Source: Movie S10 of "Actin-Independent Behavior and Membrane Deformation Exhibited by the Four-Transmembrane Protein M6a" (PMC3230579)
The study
The authors express M6a, a membrane protein abundant in the nervous system, in cultured cells and examine the structures it induces and how its molecules move. For molecule tracking they use Xenopus XTC cells, which are thin, expressing fluorescently tagged M6a at a low level.

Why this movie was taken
It compares M6a movement without and with latrunculin B, a drug that depolymerizes actin filaments. The only marker is GFP-M6a (white on black); each moving speckle is thought to be one or a few molecules. Actin is not labelled here. Left panel: before the drug. Right panel: 10 min after adding 1 µM latrunculin B. The two panels play side by side; they appear to show the same region, but this is not stated. The caption calls the thin protrusions in the left panel filopodia. Frames are 300 ms apart; the printed clock runs from 0 to about 11.7 s. Scale bar 5 µm.

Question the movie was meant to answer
How do M6a speckles move and where are they found in the cell, before and after latrunculin B treatment?

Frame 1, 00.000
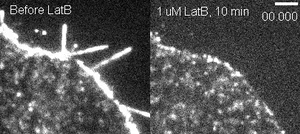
M6a is a four-pass membrane protein of the proteolipid family, so its GFP-tagged molecules sit in the lipid bilayer and can normally diffuse within it. Beneath the membrane of this thin XTC cell lies an unlabelled actin cortex. Ordinary filopodia are held out by parallel actin bundles, but whether these M6a-rich protrusions contain them is not shown here; in this study's two-colour movie of another cell, M6a protrusions carry little actin-RFP. Latrunculin B binds actin monomers and blocks their assembly, so filaments that turn over are lost. The experiment asks whether actin determines where M6a gathers and how freely it moves.

Before the drug, M6a is strongly enriched along the cell margin and in several straight filopodia, the longest roughly 9–10 µm, while the cell body carries only scattered speckles over a diffuse haze. Some of that enrichment may be geometric, because membrane folded at an edge or wrapped around a thin tube stacks more signal.

After 10 minutes in latrunculin B, the cell has no filopodia in this region, although its edge follows nearly the same course. M6a at the margin is a thin, broken row of speckles, yet still roughly twice as bright as the cell body beside it, so edge enrichment does not require an intact actin network. Whether it has weakened is uncertain, because the first recording's margin is saturated and the second is displayed on a different scale and may be bleached. Mobility cannot be judged from one frame.

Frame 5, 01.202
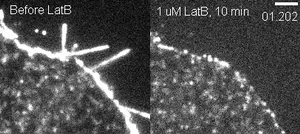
M6a in the cell body is mobile, both before and after latrunculin B. Most of the faint speckle pattern reshuffles from one 300 ms frame to the next, so few spots can be followed with confidence. This is what lateral diffusion in the bilayer would produce, since membrane proteins typically wander several tenths of a micrometre in that time. Before the drug, a few brighter spots instead stay within about 0.3 µm for the full 1.2 s; these are probably clusters, trapped molecules or slow vesicles.

The M6a-rich margin and filopodia keep their layout, although the longest filopodium's tip shifts slightly, perhaps by bending. The lasting enrichment does not show that individual molecules are held there, because the saturated signal would hide exchange.

In the drug-treated cell, speckles still line the margin, some nearly in place while others regroup. Actin loss has therefore not abolished motion or all edge localization, but any change in speed remains unresolved.

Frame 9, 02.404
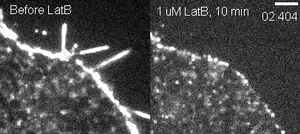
M6a is redistributing within the filopodia of the untreated cell, even though the protrusions keep their lengths and shift only slightly sideways. The middle filopodium is continuously labelled down to its root until 1.8 s, but a dimmer gap opens at its base at 2.1 s and spans roughly 1 µm at 2.4 s. M6a near its tip also breaks up briefly and then fills in, and the roots of neighbouring filopodia dim too.

The membrane tube is probably still intact, with fewer M6a molecules at its root, since the gap stays brighter than the background outside the cell. Lateral diffusion of a patchy population could do this in under a second, but flow or the root lifting out of focus is also possible. M6a is therefore enriched here without every molecule being fixed in place.

In latrunculin B, cell-body speckles keep reshuffling with no clear direction. Some margin speckles persist, while scattered ones near the bend in the edge gather into a short row. M6a can thus still occupy the edge after treatment, though it forms no filopodium-like structures.

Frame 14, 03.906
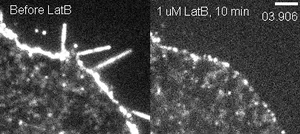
M6a bridges the gap at the middle filopodium's root on and off: faint signal joins it at 2.7 and 3.3 s, thins again at 3.6 s, and by 3.9 s the labelled shaft instead meets the margin on the side toward the longest filopodium. This supports the idea that the membrane stayed continuous while its M6a content changed, although a root moving back into focus could look similar. Meanwhile, the longest filopodium's root dims and the margin toward the lower filopodium thins into beads. The enriched margin thus seems to redistribute M6a while the filopodia hold their form.

In the untreated cell body, most speckles still reshuffle, but a few compact ones stay almost in place between 3.6 and 3.9 s. These may be transiently confined molecules or small clusters.

After latrunculin B, M6a spots spread along the edge beyond the bend while one bright spot there stays nearly fixed. Local holding at the edge therefore probably does not need an intact actin network, although some latrunculin-resistant actin may remain.

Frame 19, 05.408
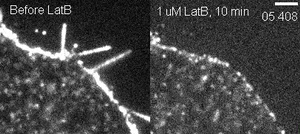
M6a keeps exchanging along the untreated cell's edge while the filopodia keep their form and drift slowly sideways, the longest one's tip by about 0.6 µm since the start. The middle filopodium's root fills and empties again: it meets the margin at 3.9 s, breaks at 4.5 s, reconnects, and is separated once more by 5.4 s, when the adjoining margin has shrunk to an isolated spot. Meanwhile, the longest filopodium's root brightens as its shaft dims. This fits a patchy, mobile M6a population in a continuous membrane, though small focus changes could contribute. The earlier refilling was therefore a fluctuation, not a lasting recovery.

In the untreated cell body, some M6a signal smears into short streaks at 5.1 s, probably from molecules moving during one exposure, while one compact spot below the upright filopodium keeps its site throughout.

After latrunculin B, beads along the edge beyond the bend merge into streaks and partly separate again, so M6a probably also moves along this margin. One bright cell-body spot stays nearly fixed until 5.1 s, then fades sharply, so some of its molecules may have bleached or left. Local confinement therefore persists after treatment, but its mechanism remains unknown.

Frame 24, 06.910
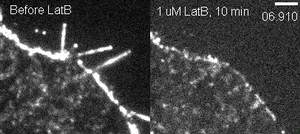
M6a in the untreated cell body shows two behaviours side by side: most molecules keep diffusing, while a few are held locally. Two compact spots below the margin stay near their sites from 5.4 to 6.6 s, one of them at a site M6a has occupied since 3.6 s; by 6.9 s one is no longer clear and the long-lived one is blurred. Their neighbours reshuffle from frame to frame, so this is probably trapping, in clusters or at the cortex or adhesions, or molecules repeatedly visiting one site; bleaching could also end a track.

In the longest filopodium, M6a reverses its earlier distribution: the shaft brightens while the root dims, consistent with exchange along a persisting protrusion. A faint line in the cell body, aligned with this filopodium, recurs from 5.7 s and may mark M6a along a membrane fold or an embedded actin root; neither is labelled. The middle filopodium's root stays depleted.

After latrunculin B, a bright cluster before the bend persists while beads beyond it regroup, and a cell-body spot has kept its site for about 3 s. From 6.6 s a faint streak extends inward from this edge, probably from M6a moving or lying along a membrane fold. Retention and exchange thus still coexist after treatment.

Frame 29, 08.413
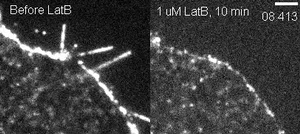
M6a shows the same mixture of free and held molecules on both sides of the comparison. In the untreated cell body most signal still reshuffles, but two compact spots below the margin stay within roughly 0.3 µm for 0.6–0.9 s, and one of them is the site below the upright filopodium that has held M6a since 3.6 s. Elongated patches also appear there by 8.1–8.4 s, probably from molecules moving during an exposure or lying along membrane folds.

M6a thins into fragments near the roots of the upright and middle filopodia by 8.4 s, while the longest one's shaft becomes more evenly labelled. All three keep their form, so M6a again redistributes without the protrusions collapsing.

After latrunculin B, holding in the interior lasts seconds too. One cell-body spot has stayed within about 0.25 µm since the start, and a neighbour less than 2 µm away, held since about 4 s, disappears between 8.1 and 8.4 s in a single step, as one or a few molecules bleaching or leaving would. Margin beads beyond the bend spread into a thinner, more continuous line. The inward streak noted earlier has dispersed, favouring transient molecular motion over a stable fold.

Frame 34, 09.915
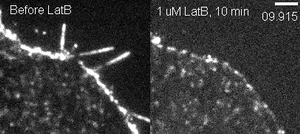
M6a redistributes in opposite directions in two neighbouring filopodia of the untreated cell, while neither visibly shortens. The middle filopodium's signal is concentrated distally until 9.0 s, then a thin line extends along its proximal shaft and the whole shaft is labelled by 9.9 s. The longest one thins at its root and concentrates M6a distally. A focus shift common to both would not easily explain this, so lateral exchange within each membrane tube is favoured.

In the untreated cell body, the spot below the upright filopodium remains at the site it has occupied since 3.6 s while its brightness fluctuates, suggesting a site that repeatedly holds M6a, or a small cluster that gains and loses molecules. A second compact spot appears farther from the margin at 9.3 s and stays put. The line aligned with the longest filopodium shortens to a patch or streak next to its root, so it neither proves nor excludes an embedded structure there.

After latrunculin B, the margin breaks into separate beads again, yet the cluster before the bend stays, as does the long-held spot in the cell body. Actin loss still leaves M6a held both at the edge and in the interior.

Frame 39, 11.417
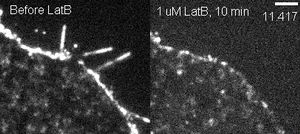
M6a in the untreated cell body again shows clear local holding. The compact spot that appeared at 9.3 s stays within about 0.3 µm to 11.4 s, while most surrounding signal reshuffles. A freely diffusing membrane protein would probably have left, so this is likely a cluster or a molecule bound to something fixed. The spot dims by about a third between 9.9 and 11.4 s, perhaps through bleaching or loss of molecules. The older site below the upright filopodium grows faint.

In the middle filopodium, M6a retreats toward the tip by 10.5–10.8 s, then relabels the shaft by 11.4 s, repeating the earlier fluctuation without a clear change in length. The longest one also regains M6a along its proximal shaft. A faint inward line remains near its root until 10.5 s and then breaks into spots, so an embedded structure there stays possible but unproven.

After latrunculin B, edge beads merge into a nearly continuous line around the bend by 10.8 s and separate again, yet one spot beyond the bend stays within roughly 0.4 µm and the long-held cell-body spot fades without leaving its site. M6a thus still combines retention with exchange, although the filopodia are absent.

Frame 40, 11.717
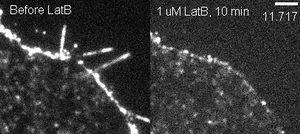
M6a keeps its two behaviours, free movement and local holding, through this last 300 ms on both sides. In the untreated cell body most speckles regroup again, but the spot held since 9.3 s is still at its site and brighter, so its holding has not ended; the rise may mean another molecule joined it or moved through. The filopodia keep their form, but M6a along the middle one's shaft breaks into beads, while a faint patch inward of the longest one's root spreads roughly along its axis, through molecules passing or lying along an unlabelled structure.

After latrunculin B, M6a clusters before and beyond the bend stay within roughly 0.5 µm while neighbouring beads smear into lines. Over the whole movie, the clearest difference is the absence of filopodia. M6a stays enriched along the edge, keeps moving along it and is still held at sites there and in the interior, so neither its mobility nor its edge enrichment appears to need an intact actin network. The loss of the filopodia could mean that they need actin, but this movie does not show how they went. A modest change in diffusion speed would need tracking.

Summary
M6a, a four-pass membrane protein, both diffuses and is held locally in the membrane of this thin cell. Before latrunculin B, it is concentrated along the margin and in straight filopodia. Most cell-body speckles reshuffle within a few 300 ms frames, as lateral diffusion would predict, while a few sites hold M6a for seconds; one below the upright filopodium stays occupied within about 0.3 µm from 3.6 to 10.2 s. M6a in the filopodia fluctuates: the middle one's root thins by 2.4 s, meets the margin at 3.9 s and separates again by 5.4 s, and its shaft is relabelled at 9.9 s. The filopodia also drift sideways, the longest one's tip by about 1.2 µm.

After latrunculin B, the cell has no filopodia, although its edge follows nearly the same course. M6a there forms a row of speckles, still two to three times brighter than the cell body, that merge and separate along the edge while some clusters persist. One cell-body spot stays within about 0.25 µm for the whole 11.7 s.

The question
M6a speckles mostly move without clear direction in the cell body; at the edge the bead pattern changes along the margin, and this study's caption for another movie describes one-dimensional movement there. Both behaviours, and local holding for seconds, occur before and after the drug. Before it, M6a is strongest along the margin and in filopodia (00.000). After it, filopodia are absent but the edge remains enriched and cell-body speckles still move (00.000, 06.910, 11.717).

Edge enrichment, free movement and holding therefore do not appear to need an intact actin network. For another membrane protein, CD93, short-lived trapping also survived latrunculin B (PMC5057110). The filopodia are less clear. Their absence suggests a need for actin, and 2 µM latrunculin B retracted all protrusions in melanoma cells (PMC2682576). Yet in this study's other movies M6a protrusions carry little actin-RFP, and M6a tubule fragments outlast about 35 min of the drug. The frame-to-frame persistence of the speckle pattern is similar in the two panels, so any change in speed is modest and would need tracking. Signal above background in the cell body falls by more than half in each recording. Bleaching, saturation, different display scales, residual actin and the lack of a vehicle control limit comparison of brightness.

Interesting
1. Three untreated filopodia (middle, longest and lower) drift slowly in the same direction, by 0.6–1.3 µm, while M6a spots outside the cell stay fixed, arguing against stage drift. The middle and longest shafts shift near their roots too, and the middle one's labelled tip moves about 1 µm outward. Roots may be carried by cortical flow, or the shafts may be loosely attached, since M6a tubule fragments move freely in another movie of the study. I am fairly sure of the drift, unsure of its cause. Imaging labelled actin with adhesion markers, with and without myosin inhibition, would test this.

2. M6a empties and refills filopodial roots within seconds. Slow exchange across a narrow neck could do this, but focus changes remain possible; moderate confidence. Imaging M6a with an inert membrane dye and bleaching the shaft would separate these.

3. The fixed spots outside the untreated cell have faint counterparts after treatment, with the same spacing and a common offset of about 0.7 µm. They show that the panels cover the same region, and that these M6a deposits stay without an intact actin network. Their strong fading suggests heavy bleaching, a warning against reading the weaker edge as an actin effect; yet dim spots survive where brighter filopodia do not, so bleaching alone is unlikely to explain the filopodia's absence. I am fairly sure of the match, but not of what they are; membrane fragments left on the glass are likely. A membrane dye and electron microscopy of the same area could identify them, and imaging through drug addition would show how the filopodia go.

